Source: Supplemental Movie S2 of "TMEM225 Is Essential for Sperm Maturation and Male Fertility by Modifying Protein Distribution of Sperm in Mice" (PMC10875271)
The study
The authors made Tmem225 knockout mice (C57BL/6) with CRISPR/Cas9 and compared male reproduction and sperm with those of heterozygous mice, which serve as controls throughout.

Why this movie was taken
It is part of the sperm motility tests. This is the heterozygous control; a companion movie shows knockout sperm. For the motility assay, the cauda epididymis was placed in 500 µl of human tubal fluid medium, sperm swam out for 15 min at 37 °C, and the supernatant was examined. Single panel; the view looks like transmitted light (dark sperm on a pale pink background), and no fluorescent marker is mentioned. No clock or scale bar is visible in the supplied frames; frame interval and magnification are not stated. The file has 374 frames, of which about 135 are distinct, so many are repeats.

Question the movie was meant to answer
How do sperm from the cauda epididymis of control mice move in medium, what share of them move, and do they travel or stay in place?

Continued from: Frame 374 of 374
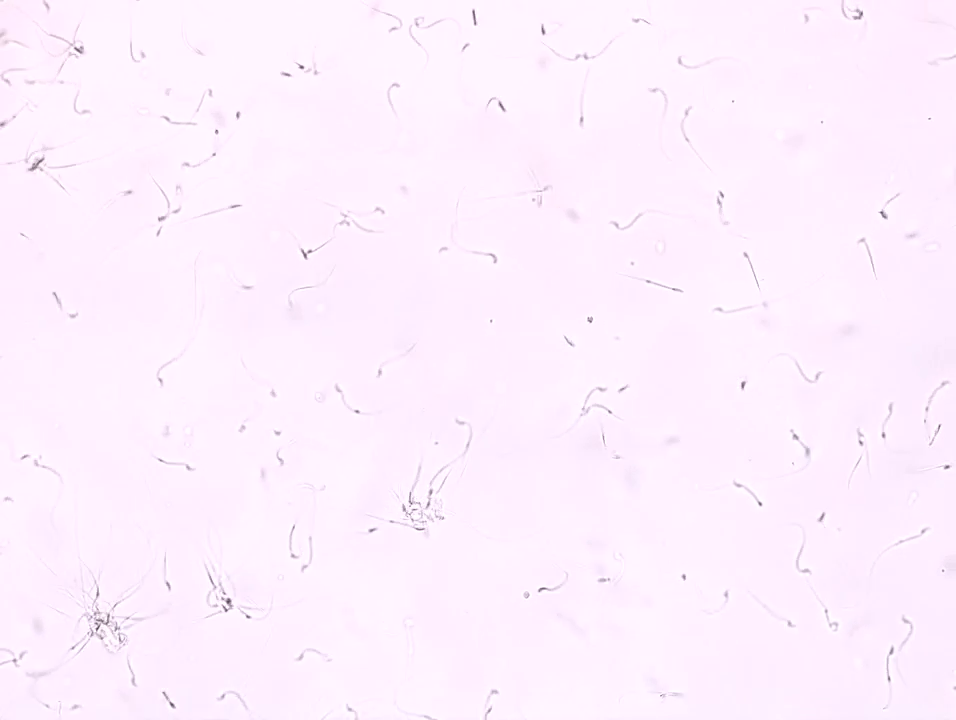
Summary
Mouse sperm swim because dynein slides the axoneme's microtubule doublets and bends the flagellum; from other work, release from the cauda raises cAMP and starts vigorous beating. There is no clock, so times are frame numbers. At frame 1 most control sperm were dispersed, and a few formed rosettes. By frame 14 some cells were crossing open fluid, others beat about held heads, and a few kept both place and shape. This mix lasted to frame 374. Tethered sperm swung their tails repeatedly (frames 23-104), then showed apparent rolling and tilting (126-173). The arched mid-field pair kept its heads and midpieces in place throughout, although thin distal tails changed course. Large rosettes rearranged their tails in place. A small rosette entered focus by frame 23 and travelled intermittently, by thrust, flow or both. Another drifted in as a blur from frame 1, sharpened into sperm by frames 128-140, and then stayed fixed, probably after sinking onto the glass. A loose cluster crossed the right side heads first (frames 273-324).

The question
The movie answers this partly. It clearly shows that many control cauda sperm beat, and that some travel while others stay in place. Frames 14-33 and 63 show swimmers beside tethered beaters; frames 104-173 show sustained beating about held heads. Staying put is therefore not immotility, since adhesion probably blocks travel. Conversely, the straight sperm sliding side-on at frames 173-273 shows that displacement can be drift. The motile share cannot be measured reliably: cells enter and leave, tails go out of focus, and frames repeat. As a rough guide, about a tenth of sperm-sized objects kept both place and shape over any fifth of the movie, against about a quarter in the companion knockout movie. The count misses some still cells, and one movie per genotype cannot establish an effect of losing TMEM225. Without frame interval or scale, speeds are unavailable.

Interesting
1. *Rosettes may move collectively.* The small rosette moved heads first at frames 23-36 and 374, and the right-hand cluster did so at frame 299-324 while specks near its path had barely moved. In other work a trio of mouse sperm joined at the head progressed about twice as fast as single cells (PMC4354980). Confidence is moderate for agglutination and for propulsion of the right-hand cluster, lower for the small rosette, because at frames 224-273 it rose with a drifting straight sperm. Tracking rosettes beside passive beads, with and without a reversible dynein inhibitor, would test this.

2. *Adhesion may hide swimming ability.* Held sperm beat for long periods. One swimmer touched an attached sperm and moved on (frames 95-117), another apparently detached and stuck again (117-126), and a third stopped against an arched cell (314-324). Reversible attachment of mouse sperm is known (PMC4354980). I am fairly sure of tethering, less sure of cell identity in these events. Non-stick or albumin-coated chambers should raise the travelling fraction; viability dye would identify dead cells among the still ones.

3. *Tethered sperm appear to roll and tilt.* Hooked heads alternate between dark and pale, and tails shorten to dots (frames 117-159). This suggests a three-dimensional beat, which could mislead planar tracking. Confidence is moderate, since focus also varies and firmly tethered mouse sperm are reported to roll only when they briefly let go (PMC4354980). High-speed holographic or multi-plane imaging would test it.

